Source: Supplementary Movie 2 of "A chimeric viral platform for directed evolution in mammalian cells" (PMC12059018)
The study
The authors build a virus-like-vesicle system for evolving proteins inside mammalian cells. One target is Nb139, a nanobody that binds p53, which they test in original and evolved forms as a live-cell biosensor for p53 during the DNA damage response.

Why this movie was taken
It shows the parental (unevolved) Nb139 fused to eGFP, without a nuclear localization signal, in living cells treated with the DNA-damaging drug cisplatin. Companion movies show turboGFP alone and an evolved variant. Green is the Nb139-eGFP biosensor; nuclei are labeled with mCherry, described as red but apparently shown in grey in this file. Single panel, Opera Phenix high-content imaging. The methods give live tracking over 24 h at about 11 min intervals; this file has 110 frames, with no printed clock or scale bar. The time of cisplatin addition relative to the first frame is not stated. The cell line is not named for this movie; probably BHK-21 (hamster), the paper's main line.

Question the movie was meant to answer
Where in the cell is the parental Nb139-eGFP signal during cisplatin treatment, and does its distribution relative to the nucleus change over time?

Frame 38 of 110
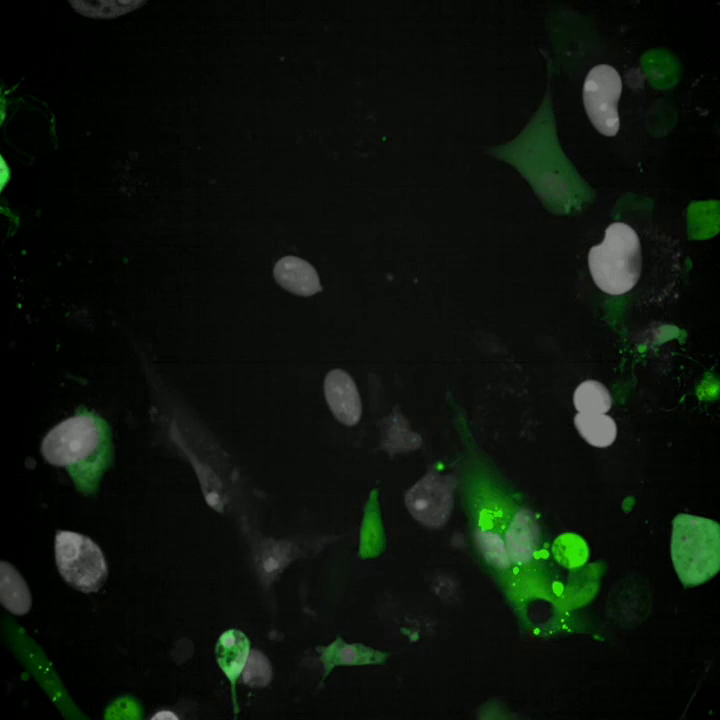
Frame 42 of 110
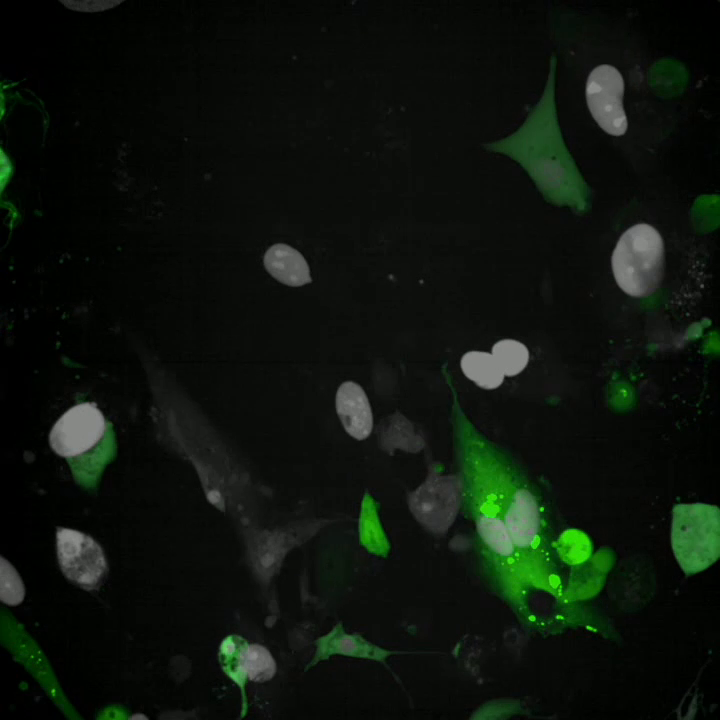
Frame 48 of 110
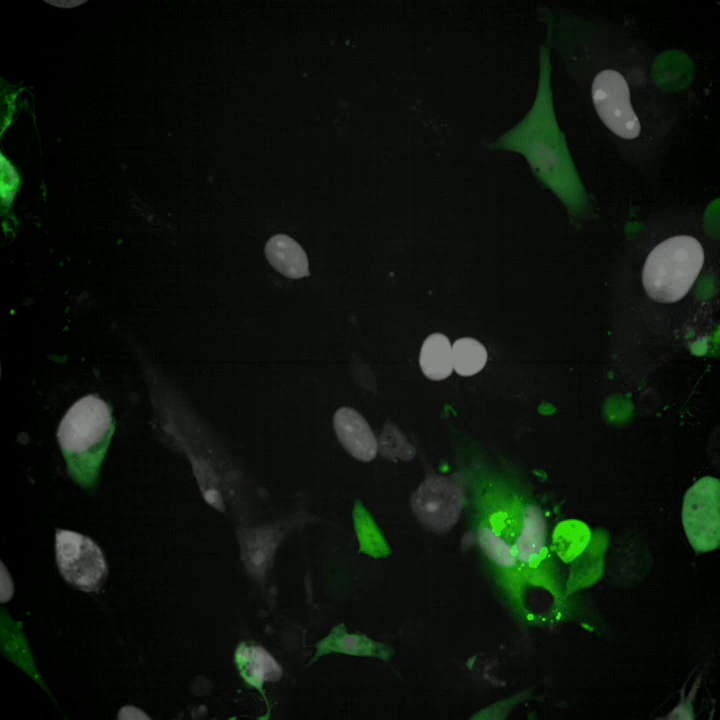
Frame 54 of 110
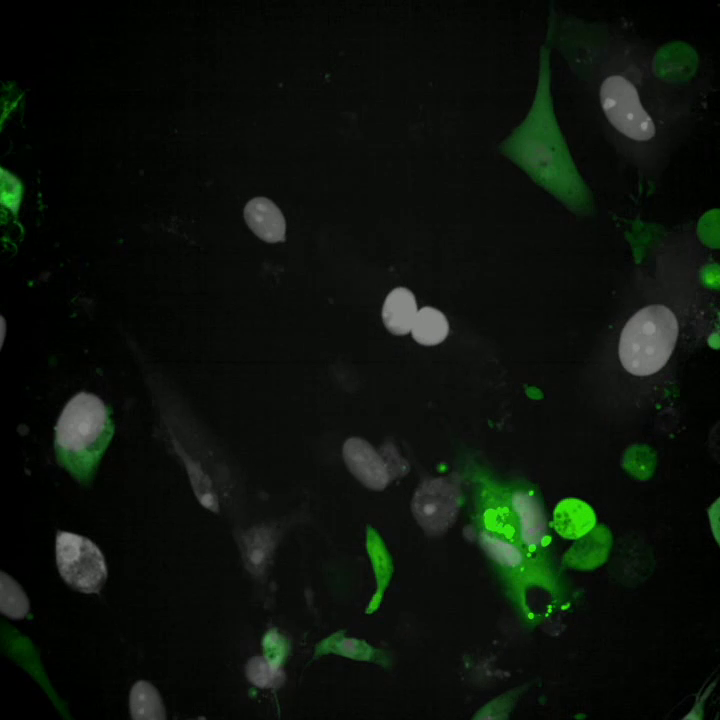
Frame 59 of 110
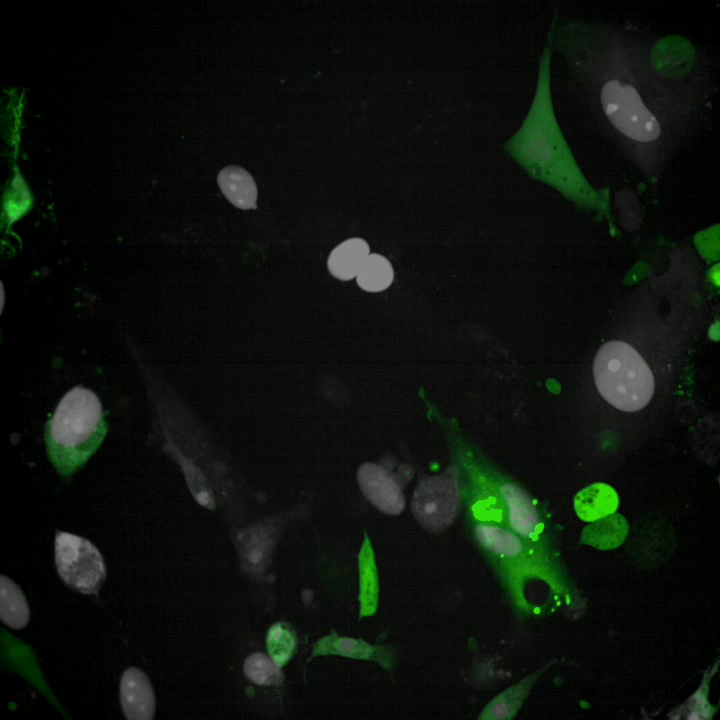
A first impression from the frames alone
MCherry appears in the cytoplasm and the nucleus loses contrast for hours before this cell collapses. Seen: early on only a bright kidney-shaped nucleus stands out. From roughly frames 44-60 the spread cytoplasm becomes visible in mCherry, by frames 72-81 the nucleus is dimmer against a brighter cell body, and by frame 85 the cell has collapsed into lobes. Known: nuclear import and pore permeability maintain compartmentation, and stress or early death signalling can weaken it. Inference: gradual failure of nuclear import or retention may precede collapse, making mCherry partitioning an early marker of a cell about to die. If pores become leaky, nuclear-to-cytoplasmic biosensor readouts would be compromised too. Fresh mCherry synthesis without import, or flattening that brings cytoplasm into focus, could look similar. The notes describe the collapse but not this slow prelude.

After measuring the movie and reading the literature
Nuclear marker slowly appears in cytoplasm under cisplatin
In 4 of 12 tracked cisplatin-treated cells the red nuclear marker appeared gradually in the cytoplasm while the nucleus kept a sharp outline, but only 1 of these 4 died on film and another cell collapsed with no such warning, so it is not shown to be an early sign of death.

What cannot be tested comes first. There is no movie without cisplatin, the data are clipped and single-plane, and there is no permeability, import or caspase reporter. The cause and mechanism are therefore open.

The observation holds. In the cell with the kidney-shaped nucleus, mCherry is at first confined to the nucleus. Up to about frame 45 the nucleus enlarges and dims in step, with its summed signal constant to about 4%, so this part is not leak. Signal around the nucleus starts to rise at about frame 38. From about frame 48 the nuclear sum falls, by 36% at frame 77, while the cytoplasm gains a roughly similar amount. The cell collapses at frames 81-82, about 8 h after onset. The nuclear edge stays as sharp as before, and an unclipped neighbour, D, shows no rise in the same frames. Focus, bleaching and scaling therefore do not explain it.

It repeats in 4 of 12 nuclei that I tracked, chosen by eye: two in this movie, one of three in the turboGFP movie and one of three in the evolved-biosensor movie. The nanobody is not needed.

The interpretation is half right at best. Movement of mCherry out of the nucleus is the leading reading, at about 65%. Against it, the ring in cell A rises before the nuclear total falls, and in the other three cells the cytoplasm gains more than the nucleus loses; in the turboGFP-movie cell the nuclear total ends where it started. New protein made without matching import may contribute. Late values in two cells also show slight edge broadening.

The claim that this marks a cell about to die fails on the available counts. One of four leaking cells died on film. The oval cell stays spread for about 13 h after onset, the evolved-biosensor-movie cell retracts without fragmenting, and the turboGFP-movie cell is intact at the end. A small nucleus beside the vacuolated green cell shows no rise up to frame 74 and collapses at 75. Later death of the survivors is not excluded.

The paper uses mCherry only to find nuclei and does not report this. Supplementary Fig. 8 happens to show faint haze round the oval cell, without comment. Release of nuclear proteins into the cytoplasm under cisplatin is already described in mouse fibroblasts, attributed to Bax-dependent rupture of nuclear bubbles (PMC7184752; PMC7501853). No bubble was seen in cell A, but 11 min sampling could miss one. What is left as new is the per-cell timing, which makes this a modest new case of a known kind.

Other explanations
1. Fresh mCherry made faster than it is imported: about 20% as main cause, more as a contributor. For: gain exceeds loss in 3 of 4 cells; ring rises before the nuclear total falls in A. Against: nuclear total falls in A, B and M3.
2. Flattening or optical-section effect: about 10% as main cause. For: nuclear area rises (A +59%, B about +30%, M1 +31%, though D also +29% without any rise of ring). Against: A's outline stays sharp and the area-integrated signal was constant through the first 25% of growth; flattening alone should not brighten cytoplasm.
3. Overlap by another cell, bleaching, or display scaling: about 5% together. Against: the haze fills the cell's own outline and its signal stays in the collapsing lobes; D does not change.
4. Repeated Bax-type nuclear bubble rupture is a mechanism within the main reading, not excluded: no bubble was seen in cell A and none is resolvable in the clipped M3 view, but 11 min sampling can miss short events. A dark patch on A's nuclear edge at frames 56-64 is unexplained. M3's faster onset (about 1 h) would suit rupture better than a slow import loss.
5. A virus-replicon effect on transport is untestable: the delivery method for these cells is not stated.

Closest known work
PMC7184752 (opened), nearest: review stating that cisplatin and other stresses send nuclear proteins (nucleophosmin, nucleolin, histone H1) into the cytoplasm before apoptotic morphology, imaged live, Bax/Bak-dependent and caspase-independent; envelope-targeted Bax can do this without apparent death. It also describes early pore leakiness. Differs: mouse fibroblasts, other reporters, bubbles that rupture.
PMC7501853 (opened): 25 uM cisplatin for 24 h in MEFs redistributes nesprin-1/2 from envelope to cytoplasm, Bax-dependent; cites the same nuclear protein redistribution. Differs: fixed-cell staining of envelope proteins, no timing per cell.
PMC13761373 (not opened, abstract): NLS-GFP time-lapse of blebs and repeated ruptures.
PMC9773396 (not opened, abstract): envelope permeability rises late in parvovirus infection.
Left as new: per-cell timing (about 8 h before collapse in one cell; up to ~13 h without collapse in another) with an mCherry marker in these (probably BHK-21) cells.

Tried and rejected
First tracker locked on background after a field jump; discarded and redone. Cells B, M1 and M3 needed hand waypoints. Nuclear dimming from frame 1 as leak: rejected, integral constant to frame 45. Death-predictor idea: rejected by B, M3, M1 (no death on film) and F (death without rise). Defocus: tested by edge width, rejected for A and M1, not fully for late B and M3. Negative cytoplasmic excess in early frames shows uneven background, so early ratios are imprecise. Green-positive dying cells were not used, because their mCherry is diffuse from the start or mixed with green.

